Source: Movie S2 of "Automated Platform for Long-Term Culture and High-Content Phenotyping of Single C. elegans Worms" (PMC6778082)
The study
The authors build a transparent microfluidic chip to culture single C. elegans from embryo to adult, and use it to test the drug tetramisole. The chip has eight lanes of six growth chambers (each 1280 x 1280 x 80 µm). Each chamber has rows of 24 narrow filter structures on two opposite sides; in the middle of the row on the media inlet side is one embryo pocket.

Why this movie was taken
It documents the loading step, done in S-medium before bacteria or drug are added. Embryos are wild-type N2, obtained by bleaching adults. Flow from the inlet brings them to the pockets; a short, stronger flow pulse is then applied. Single-panel brightfield, 10x objective, no fluorescent marker, on a motorized stage, so the view may move between chip positions. Described as real time; frame interval not stated. Scale bar 300 µm. A moulded "80" shows in the first frame; its meaning and that of the small coloured marks are not explained.

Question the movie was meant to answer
Where are the embryos relative to pockets and chambers during loading, and how does their position respond to changes in flow?

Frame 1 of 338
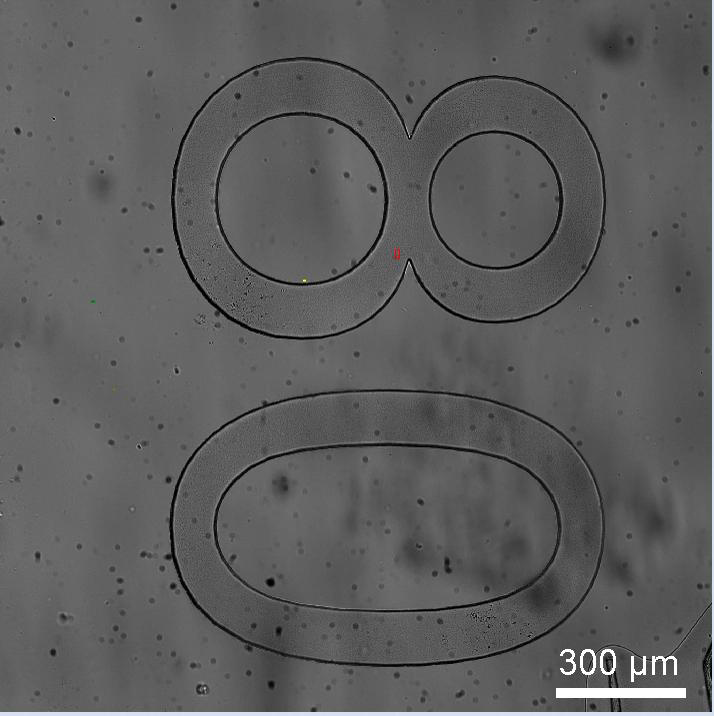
The biological parts here are wild-type C. elegans embryos, which will be carried through S-medium into growth chambers. Each embryo is an ellipsoid of roughly 50 by 30 µm inside a stiff, chitin-containing eggshell. That shell and the permeability barrier beneath it let embryos survive the bleach that dissolves their mothers, and should also help them tolerate handling in flow. An embryo can twitch late in development but cannot crawl before hatching, so during loading its position should depend on flow, contact with walls and settling, not on behaviour. By design, each chamber holds one embryo in an inlet-side pocket, between filters that let liquid pass. Holding single embryos allows each animal to be followed from hatching to adulthood; food and drug come later. The movie probes whether embryos reach the pockets and where they move when the flow is strengthened.

For now, no embryo can be identified and neither loading nor flow can be judged. The view covers the moulded "80", with only the edge of what is probably a channel structure at the lower corner. The scattered specks are mostly about 15 µm or less, too small for whole embryos, and lack an eggshell outline; they are probably debris or surface marks.

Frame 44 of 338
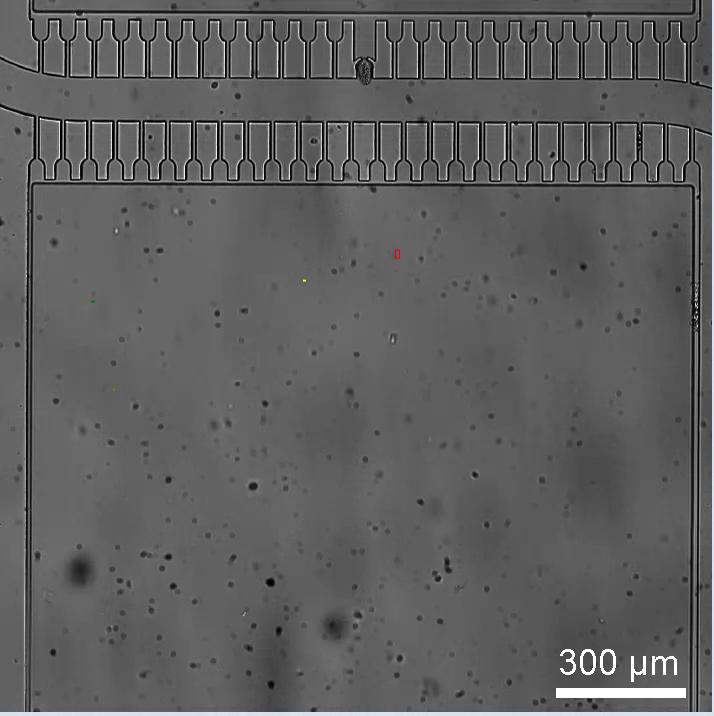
Embryos have already reached their pockets, one in each of the two neighbouring chambers surveyed, so the actual trapping happened before these views. The displacement here is stage travel along the lane, because each embryo moves together with its filters. The first embryo keeps its place in the pocket mouth through several views; the second, in the next chamber, now sits the same way, seated against the inward-pointing lips with its rear end at the edge of the supply channel. Each lies with its long axis pointing into the chamber.

Flow through the pocket probably drew each embryo in and turned it lengthwise, and the gap between the lips is too narrow for the stiff eggshell under gentle flow. A seated embryo would also block much of that path, which should discourage a second from entering. No embryo is evident in the visible part of the chamber below. Many specks stay fixed while the chip moves, so they lie in the optics and cannot report flow.

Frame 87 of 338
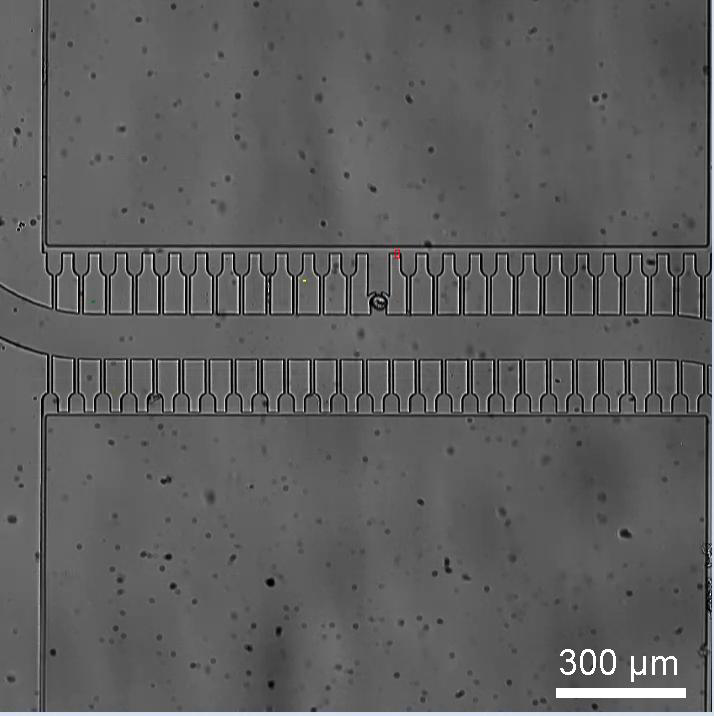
Single-embryo trapping has worked in each chamber surveyed so far, with no release yet. As the stage moves along the lane, the embryo described last stays seated, and the next two pockets each hold one more. None is seen travelling into its pocket or slipping past the lips, as expected if flow is gentle or off.

The newest occupant looks different: compact and nearly round, with a bright interior, lying within the pocket mouth instead of reaching the channel edge. It is probably an embryo tipped toward the optical axis and seen nearly end-on, which the 80 µm chamber height would allow, though another rounded body cannot be excluded. Lengthwise alignment is therefore common but perhaps not necessary for capture.

Translucent, irregular pieces inside the chambers keep their places relative to the walls between views. They lack an embryo's dense contents and may be remnants of bleaching. Their stillness suggests weak flow there, unless they are stuck.

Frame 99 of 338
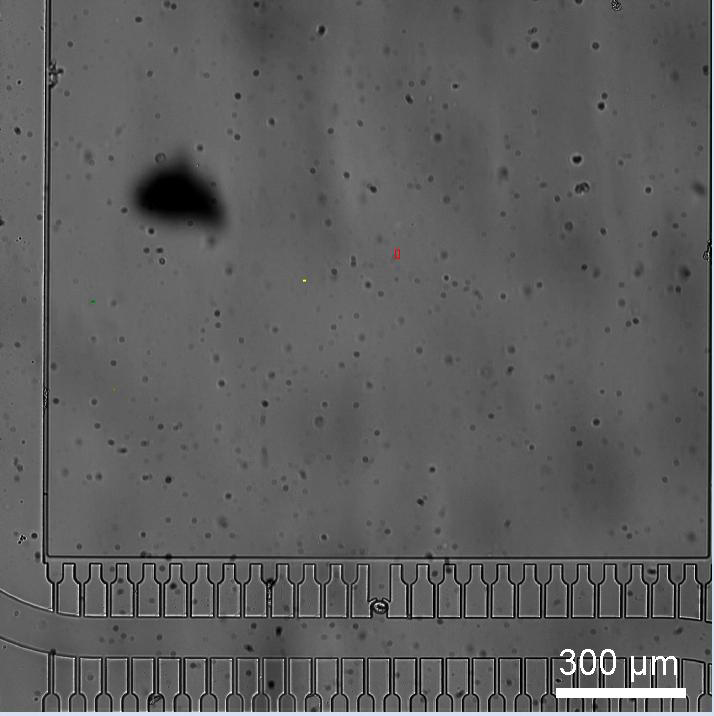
The embryo described last remains held at its pocket mouth, so loading has not advanced to release into the chamber behind it. The stage first moves to bring that chamber into view, then pauses, and during the pause the embryo does not shift against the lips. This absence of drift fits weak or no flow, or a firm fit against the lips, and gives no sign of the stronger pulse.

With stage motion gone, its outline is still nearly round, roughly 29 by 26 µm if the 1280 µm chamber width sets the scale (the printed bar gives values about 20% larger). That matches the usual width of an embryo, about 30 µm (PMC5980161), so it is probably standing nearly end-on, as the chamber height allows. The interior shows a bright, bent band inside a dark rim, which would fit an embryo that has begun to fold inside its shell, although stage cannot be read from one view.

No embryo is evident in the visible chamber. The opaque body there, about 150 µm wide, is far too large for one; blurred yet fixed relative to the walls, it is probably dirt outside the focal plane, perhaps on the chip's surface.

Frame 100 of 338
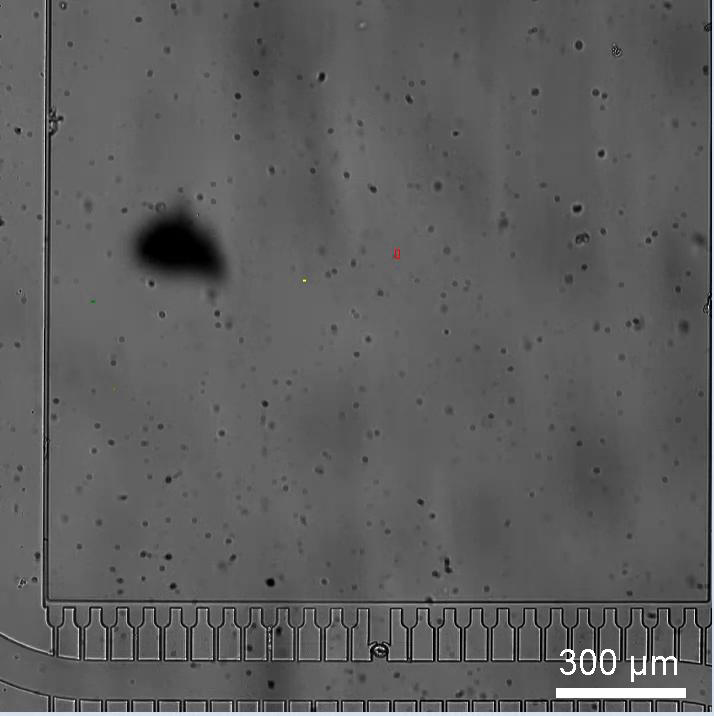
The embryo stays trapped at its pocket mouth, and nothing in its position suggests that flow has strengthened. The stage is moving again: the embryo, the filters beside it and the supply channel shift together by about 85 µm, so the embryo's place against the lips does not change. Its outline is also unchanged, giving no sign of it turning or being squeezed through. No embryo is evident in the visible chamber.

The opaque body seems to come about 10 µm closer to the filter row, but nearby specks and a clump on the chamber wall at the same level show a similar extra shift. This is stage-motion distortion, not flow carrying material through the chamber. This single step cannot separate an embryo held firmly by the lips from one resting in still medium; only the stronger pulse would test that.

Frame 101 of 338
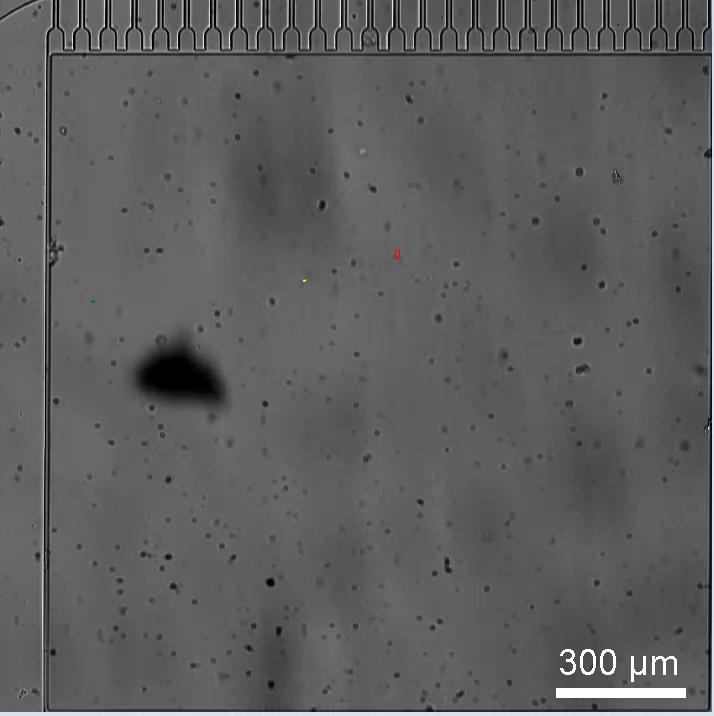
The chamber behind the trapped embryo appears to hold no embryo, and nothing shows that release has begun. The stage has travelled roughly 250 µm across this chamber. The embryo and its pocket are now out of view, so its position cannot be checked in this step, while the filter row on the far side has appeared. That row has no visible pocket gap, as expected for the outlet side: medium can pass between the posts, but an embryo pushed into the chamber, or the larva that hatches from it, should stay inside.

One faint, rounded body, about 25 µm across, lies among those filters. It lacks an embryo's dense contents and is probably debris. The opaque body and the wall clumps travel with the chamber to within the stage-motion distortion already noted, so there is still no sign of the stronger pulse.

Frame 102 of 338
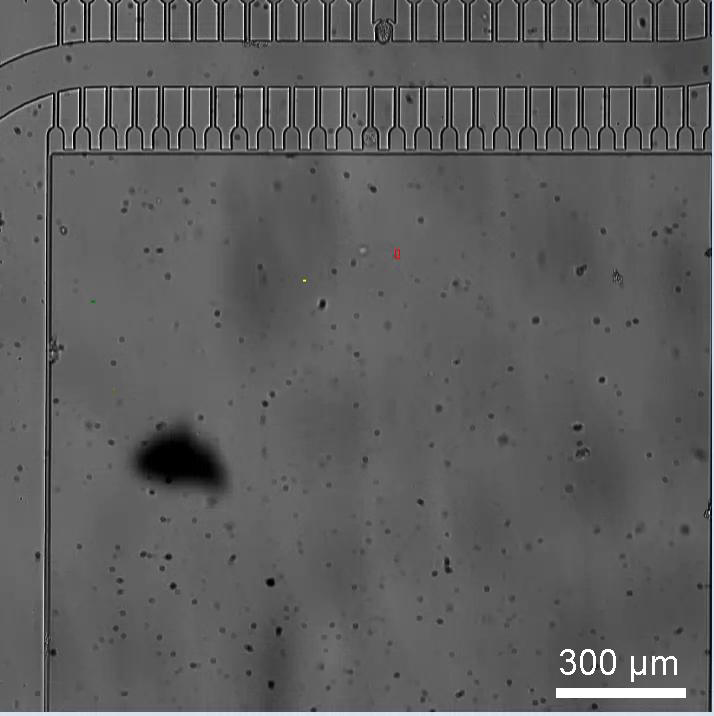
Another chamber has captured a single embryo, apparently the fifth in a row, and it is still held at the inlet side. As the stage carries the view past the empty chamber's outlet filters, the next chamber's pocket appears with a dense, granular, oval embryo, about 40 by 28 µm. Its long axis points into the chamber and its rear end reaches the channel edge, so it is seated roughly lengthwise like the first two, perhaps slightly tilted.

The layout suggests how filling passes along the lane. The channel between the chambers serves the outlet filters of one and the pocket of the next, and its end curves away beside the chamber. Liquid can probably bypass the chamber along this curve, so once an embryo plugs a pocket, flow would carry later embryos onward.

The rounded body among the outlet filters keeps its place, as stuck debris would. The embryo was not in the previous view, so its arrival was not seen, and nothing indicates a stronger pulse.

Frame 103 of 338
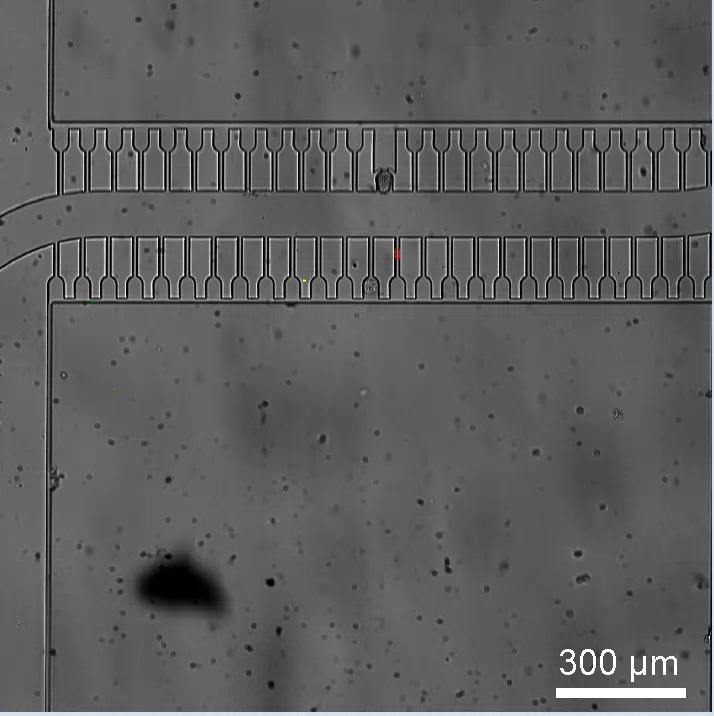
The fifth embryo is still held on the channel side of its pocket, so this chamber is at the trapping stage and not yet at release. The stage has moved about 285 µm further along the lane, and the embryo, its filters and the rounded debris among the outlet filters shift together, so the embryo has not advanced against the lips or backed out into the channel.

The rest of its pocket is now in view. Beyond the lips, a passage about 40 µm wide opens into the chamber and looks empty, as does the visible strip of chamber. The lips therefore appear to be the main barrier left: a stronger push would probably have to deform the eggshell, the soft chip walls or both, after which the embryo could pass freely.

No second embryo waits at this pocket or in the visible channel. Surplus embryos may have been carried onward, or few may have been loaded; this view cannot distinguish these.

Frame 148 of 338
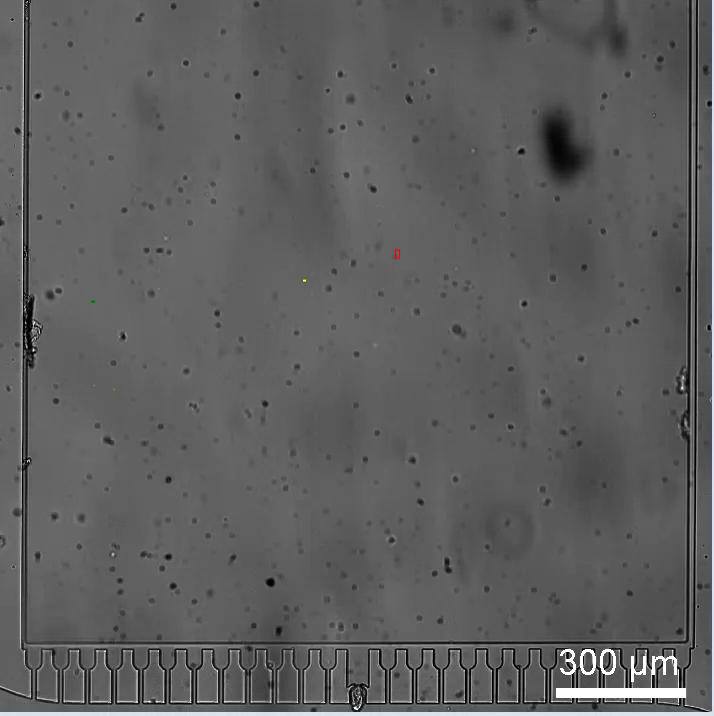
The trap has now caught what is apparently a sixth embryo, which would mean one per chamber along this six-chamber lane, if the survey began at its first chamber. The fifth embryo stays seated as its chamber passes through view, and the sixth is already in place when its pocket appears. This newest embryo sits lengthwise at the lips, its rear end protruding slightly into the supply channel, and it keeps that position while the stage moves on, so release has not begun.

The supply channel strengthens the bypass idea: it turns off on opposite sides at successive chambers, suggesting a winding path around them. In similar traps, flow takes the easier route through an empty pocket until a particle plugs it, then carries later ones onward. That probably explains single occupancy here, though no capture was seen.

Neither chamber shows an embryo inside, and debris keeps its place relative to the walls, so the stronger pulse is still not evident.

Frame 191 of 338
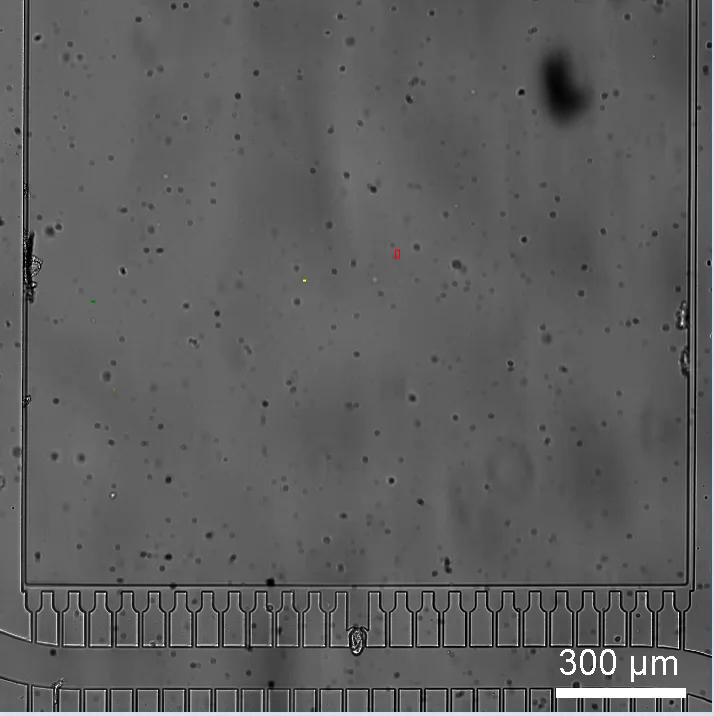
The sixth embryo remains trapped in its pocket, and its chamber is probably the last in the lane. When the view travels to the chamber's outlet filters, the channel beyond them is bounded by a continuous wall, with no further filters or pocket. This supports a count of one embryo per chamber, though it does not show how the embryos were distributed during filling.

The stage then reverses, and the embryo is back at the lips in the same lengthwise pose, its rear end still protruding roughly 20 µm into the channel. The view finally stops here, and over the last frames the shell neither advances nor backs out. Inside it, bright, fold-like bands change slightly while the outline and nearby wall debris do not. This is possibly an older embryo twitching within its eggshell; it moves the contents, not the egg, so position still depends on flow and the lips.

The stop is probably preparation for the pulse, since pocket, channel and the receiving chamber are all in view and no embryo is evident inside the chamber.

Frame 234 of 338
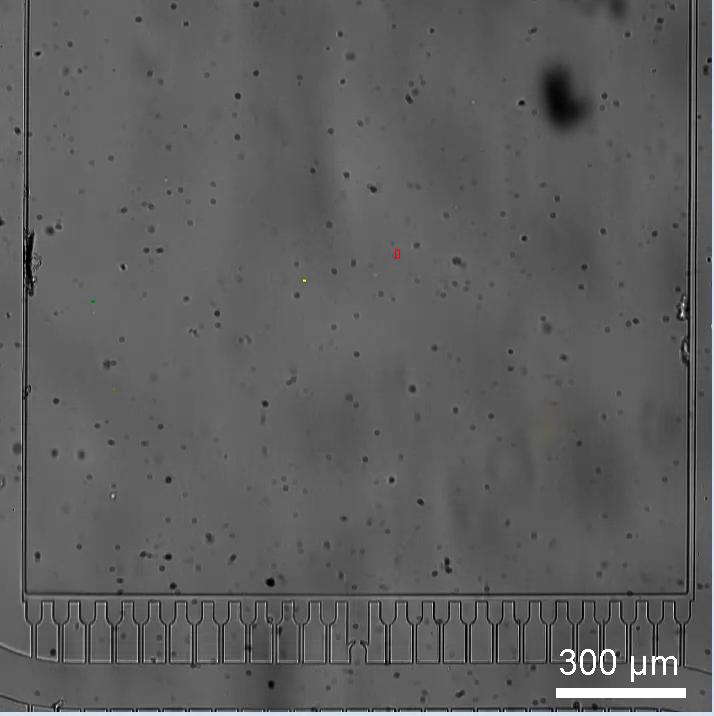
The sixth embryo is released as the chamber swells. Its shell stays seated until about frame 207; then the chamber's side walls begin to bow apart, by about 6 µm in total at frames 217–220. This swelling is direct evidence of raised pressure, so the stronger flow pulse is very probably the cause. Over frames 207–212 the embryo advances about 8 µm and its front bulges between the lips, whose gap is roughly 10–15 µm against an embryo about 27 µm wide. Eggshell, lips or both must therefore deform. By frame 213 it is gone from the pocket, and a faint smear of embryo size appears about 1 mm into the chamber for that frame only: probably the embryo in flight.

At the outlet filters, an embryo-sized oval body now fills the mouth of one gap that lacked it before. It is probably the released embryo, retained where medium drains. The granular material in the slit behind it was there before the pulse, so it is not contents leaked from the shell.

The walls return to their resting width by about frame 231, so the pulse has ended. The lips look intact, and no second embryo is captured.

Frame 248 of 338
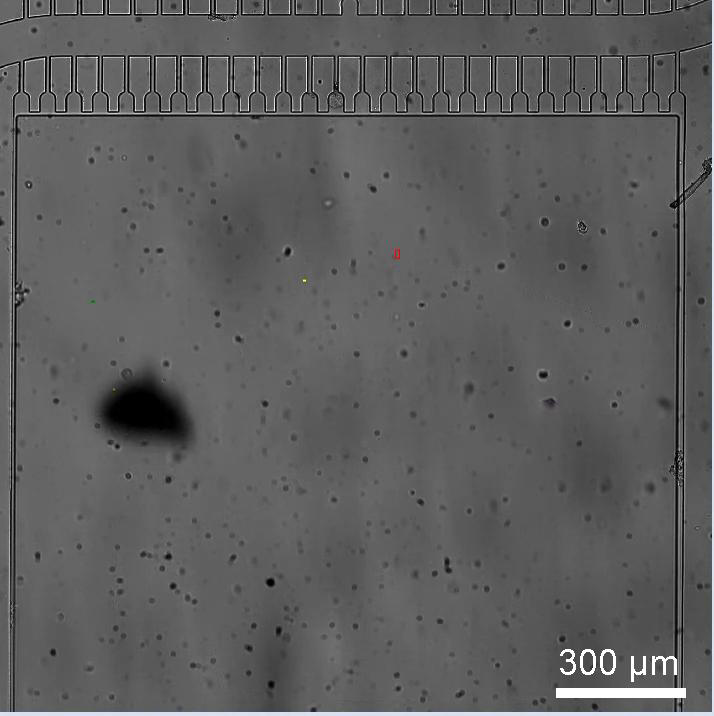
The stronger pulse acted on more than the sixth chamber: the fifth chamber's pocket is now empty too, although it held an embryo on the earlier pass. A pressure rise in the shared channel would push on neighbouring plugged pockets, so these two embryos may have been released at nearly the same time. The second release happened out of view; the stage is now travelling back to check the result.

A dark, dense, round body, about 27 µm across, fills the mouth of one outlet gap in the fifth chamber, where nothing was lodged before. It is probably the released embryo, stopped where medium drains and seen nearly end-on. A small bright particle well inside the chamber is only about 15 µm across and lies where it lay before the pulse, so it is not the embryo, and even the strong flow did not dislodge it.

In the fourth chamber, the rounded debris is still lodged among the outlet filters. No embryo is evident inside, but its pocket is not yet visible.

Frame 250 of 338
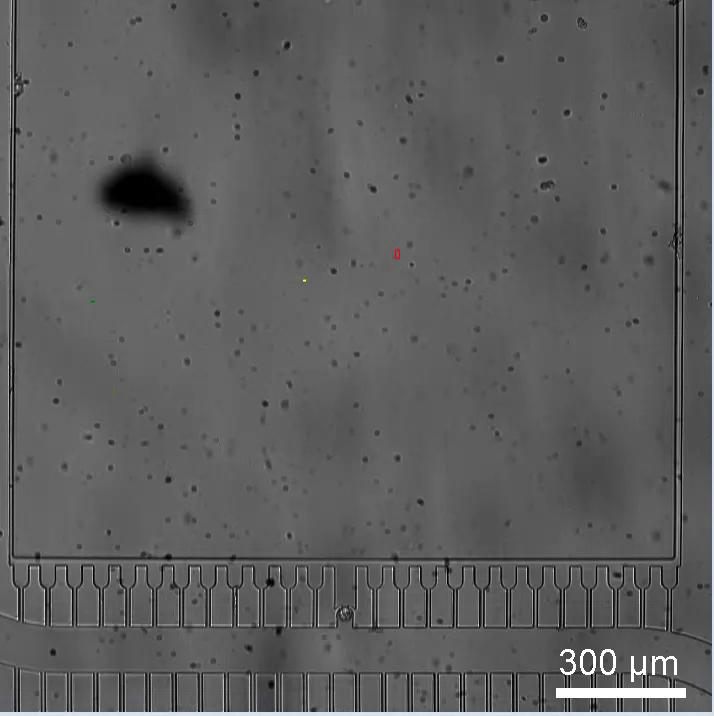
The fourth embryo has not been released: the returning stage brings its pocket into view, and a compact, rounded body about 30 µm across still sits at the mouth, near the supply channel. The pulse therefore did not free every trapped embryo, although the fifth and sixth pockets are empty. A replacement embryo cannot be excluded, but the rounded shape and position match the original occupant.

Pose is a plausible reason. An embryo lying lengthwise can enter the lips tip first and be squeezed gradually. One standing nearly end-on to the view meets the lips along its whole side, so its full length would have to be compressed at once, needing more deformation of shell or lips. Alternatively, this pocket may have received less pressure, or its lips may be slightly narrower.

No embryo is evident inside the visible chamber, consistent with failed release. The embryo's place at the mouth could be checked only once here, so slight movement would be missed.

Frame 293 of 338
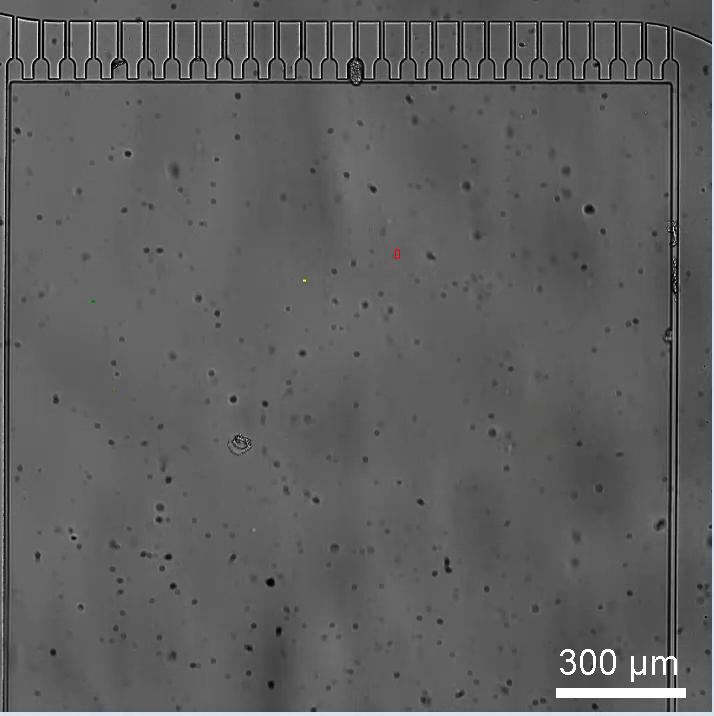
The pulse has released most of the lane's embryos and swept them across to the outlet filters. As the stage travels to the lane's end and turns back, the third, second and first chambers each show a dense, oval body lodged in one outlet gap that was clear before. The second and first pockets are empty, and so is the third. The fourth embryo now looks like an exception, favouring a local cause such as its pose or pocket.

The third embryo, about 50 by 27 µm, lies lengthwise in the wider, chamber-facing part of its gap and keeps this place on both passes. Draining medium probably turned and drew it in, while the narrow slit behind stops the eggshell. Its length and width are close to those it had in its pocket before the pulse, so no lasting change of shape is evident. Hatching should let the larva crawl back into the chamber.

A translucent, rimmed piece in this chamber lies about where it lay before the pulse, so it is probably stuck and is not a second embryo.

